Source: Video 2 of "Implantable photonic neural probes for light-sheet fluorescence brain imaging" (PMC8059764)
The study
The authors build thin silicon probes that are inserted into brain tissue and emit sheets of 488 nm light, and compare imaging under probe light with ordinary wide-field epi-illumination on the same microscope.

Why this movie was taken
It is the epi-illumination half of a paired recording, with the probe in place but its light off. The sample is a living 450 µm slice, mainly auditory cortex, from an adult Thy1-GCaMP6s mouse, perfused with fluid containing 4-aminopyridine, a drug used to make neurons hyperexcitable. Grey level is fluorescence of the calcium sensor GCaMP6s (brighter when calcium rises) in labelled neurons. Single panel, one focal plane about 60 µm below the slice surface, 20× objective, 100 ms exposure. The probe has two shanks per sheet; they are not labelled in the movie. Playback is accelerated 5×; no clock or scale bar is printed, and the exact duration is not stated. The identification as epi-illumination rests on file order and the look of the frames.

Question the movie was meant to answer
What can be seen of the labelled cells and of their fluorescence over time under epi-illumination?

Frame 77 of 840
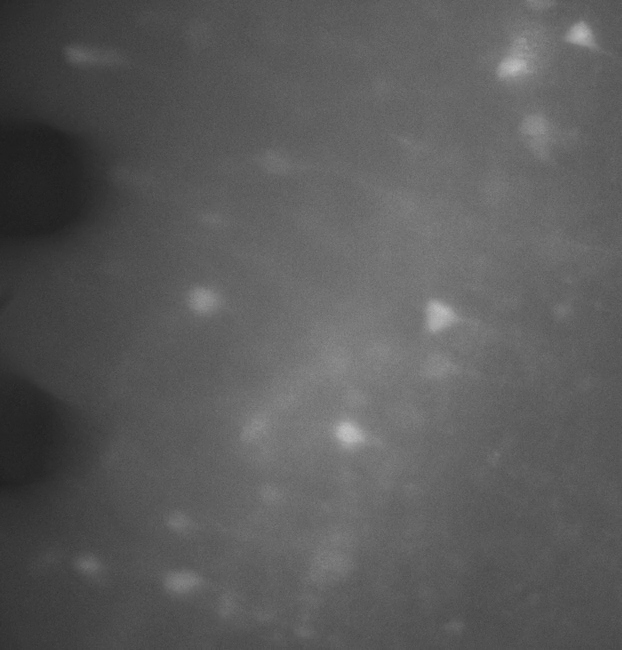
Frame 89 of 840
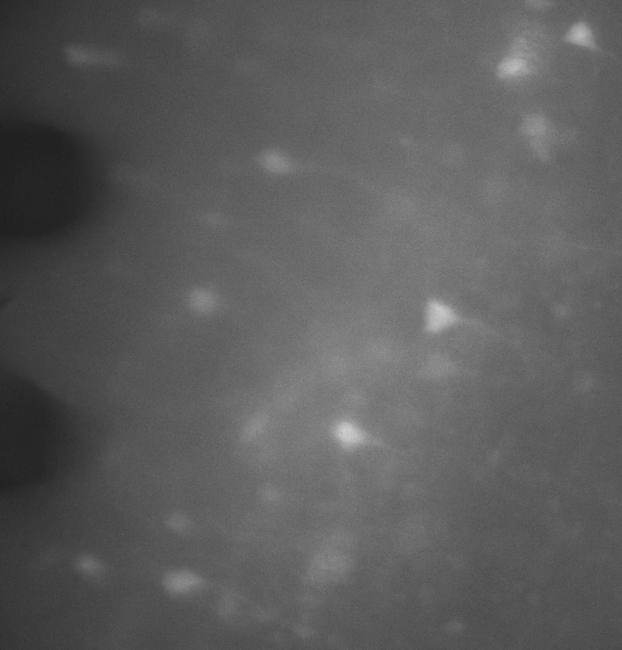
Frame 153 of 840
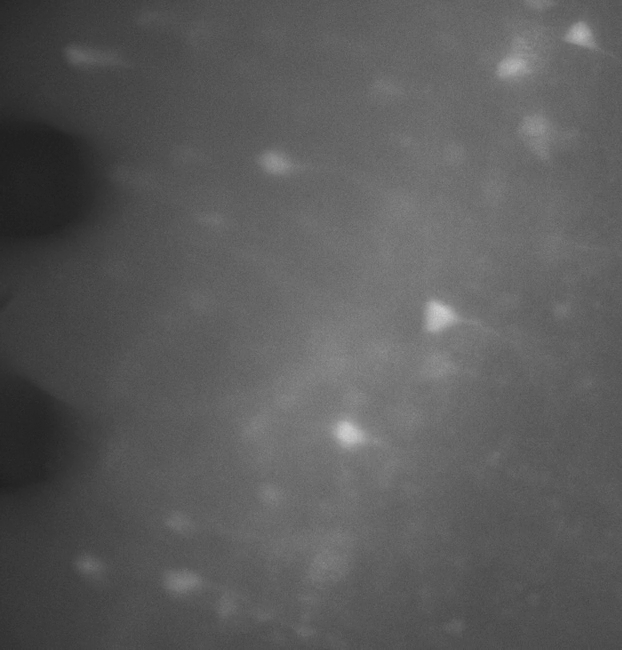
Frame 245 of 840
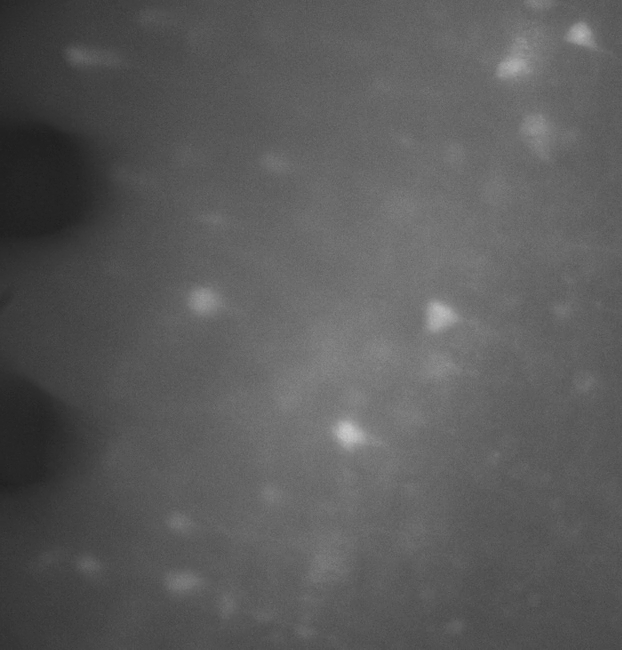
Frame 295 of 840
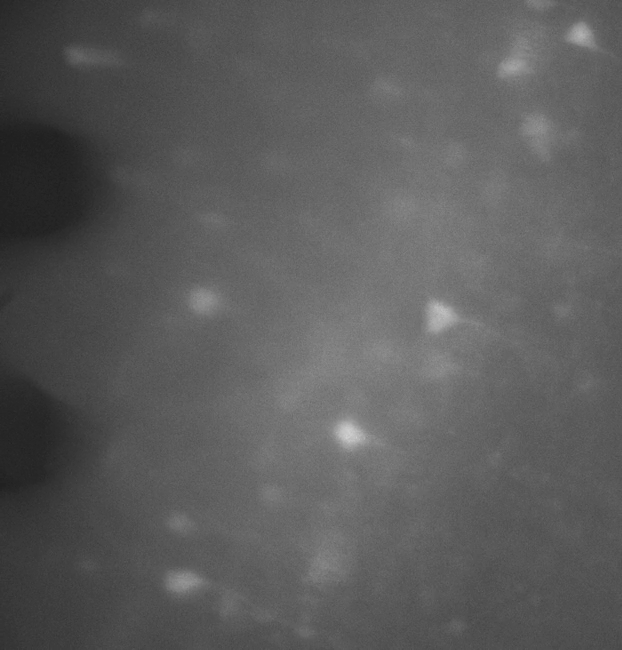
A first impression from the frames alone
Neurons switch between a hidden low state and a long, repeatable high-calcium plateau. The frames show each cell leave the haze, hold a near-constant level for roughly 100 or more frames, sink back, and return to a similar level. The rounded soma is on at about 170-330, 425-545 and 660-800. The upper-shank soma is on at about 77-220, 387-560 and 743 to the end. The small soma is on at about 55-250, 490-690 and 805 to the end. If each frame is one 100 ms exposure, the plateaus last over 10 s, far longer than GCaMP6s decay after a short burst. The plateau could be continued firing, a regenerative persistent depolarisation or depolarisation block under 4-aminopyridine, or sensor saturation. Each cell keeps its own timing, so a two-state process inside single cells is a real alternative to network drive.

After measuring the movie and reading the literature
Some drugged neurons hold calcium high for tens of seconds
In one mouse cortex slice treated with 4-aminopyridine, 9 of 44 active spots, including the three neurons named, rise quickly to a similar high calcium signal, hold it for about 13 to 24 seconds and drop back; the paper already plots two of those three neurons, and the cause is untested.

The cause of these episodes cannot be decided here: the movies have no voltage recording, no blockers and no drug-free slice. What can be decided is whether they exist, and they do.

In this 4-aminopyridine-treated slice, 3 of 3 named neurons leave the haze in 2-3 s, stay bright, and fall with a time constant of 3-5 s. At 9.13 frames per second, inferred from the stated 92 s segment, complete epi plateaus last 13-23 s. Each cell returns to a similar level, for example 34.2, 33.9 and 35.0 grey levels in the upper soma. The image neither drifts nor saturates.

This is a minority pattern. Of 44 active spots, 30 have episodes over 10 s but only 9 are switch-like. Two bright neighbours fluctuate in a graded way. In the light-sheet movie of the same cells, 5 of 49 spots pass. The cerebellar Cal-520 movie gives 0 of 38, while equally short windows of the main movie give 5-10; tissue, dye and objective differ, so it is no matched control.

Five switch-like cells share no timing beyond chance, at zero lag (p=0.58) or within 10 s (p=0.35); a planted shared signal was found both times. This argues against one strong common event, but with 1-3 cycles per cell it cannot show that timing arises inside each cell.

Several measurements go against a strict two-state process. Plateaus sag from 35 to 28 or wobble, light-sheet peaks decline from 82 to 59 and bimodality there is only 0.51-0.58, though fading probe light contributes. In one cell the process leads the soma by 0.4-0.9 s at onset, but it leads the fall too, as faster kinetics in a thin process would give. Decay shape does not settle sensor saturation, and a bump before the fall was shared by neighbours.

The likeliest account is slow bursts or plateaus of single neurons. The nearest paper opened reports mouse layer 6b neurons with intrinsic plateaus, two with bursts of 8.5-35 s. Store-driven events, median 18 s in striatum, and private synaptic input remain open.

Most of this is already in print: Fig. 12(c) plots the rounded soma (neuron 4) and upper soma (neuron 15) over this segment, and the supplement notes the long duration of some events. Fig. 11 and Fig. 15 add only contrast and light decay. What is left is a description of unsynchronised switch-like cells in one slice.

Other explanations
1. Calcium-store/mGluR slow oscillation (0.2). For: TTX-resistant striatal events have a median of 18 s. Against: faster, squarer onsets here; not tested.
2. Network or seizure-like drive (0.15). Against: no shared timing among 5 cells. Private synaptic input to each cell is not excluded.
3. Partial GCaMP6s saturation making graded firing look flat (0.3, can coexist with any of the others). For: a repeatable ceiling in epi. Against: sag and wobble on the plateau. Decay-shape test inconclusive (smooth falls in the upper cell, shoulders in the rounded cell).
4. Depolarisation block during the plateau (about 0.15, part of the electrical reading). No optical signature found.
5. Unhealthy or injured slice neurons cycling (0.1, can coexist): untested; repeated full recovery is mildly against.
6. Drift, focus, display or bleaching artefact (<0.02): checks.
7. Driven by epi light (<0.05): the cells also cycle under light-sheet light, but never recorded without 488 nm light.

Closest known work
Nearest opened: PMC4908144, mouse cortical layer 6b cells with plateau potentials and intrinsic slow bursts. Mean bursts 1.3-3.1 s, but two of 11 regular cells had bursts of 8.5-35 s at 0.01-0.03 Hz, the time scale seen here. Differs: patch clamp, no 4-AP, known layer.
PMC3893197 (opened): TTX-resistant store-driven calcium events, median 18 s, in striatal putative neurons. Differs: striatum, no 4-AP.
PMC6927941 (opened): store-operated channels in those oscillations, up to about 300 s.
PMC12295800 (opened): 4-AP; interneuron depolarisation block 51 s, pyramidal firing 42 s, synchronous seizures in entorhinal cortex.
PMC7099654 (opened): 4-AP oscillations mediated mainly by GABA-A; ictal-like episodes of 21 s with GABA blockers, human tissue.
PMC2518052 (not available; title seen in a check's references): persistently active, pacemaker-like neocortical neurons.
Left as new: only the description of unsynchronised, switch-like calcium episodes in 9 of 44 spots of one 4-AP slice.

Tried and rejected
Bump before the fall as exit from depolarisation block: clearest in light-sheet for the upper cell (17 grey levels, noise 2.7), but two bright neighbours rose 8-9% in the same frames, so shared light change explains it as well. Mostly absent in epi.
Decay shape as a saturation test: inconclusive.
Process leading the soma as the site of onset: lead is real in one cell but also present at the falls.
Synchrony, zero lag and lagged: none beyond chance, planted control found.
A bimodality coefficient cut-off alone (>0.555) passes 29 of 44 spots, so it is too lenient and was not used for the count.

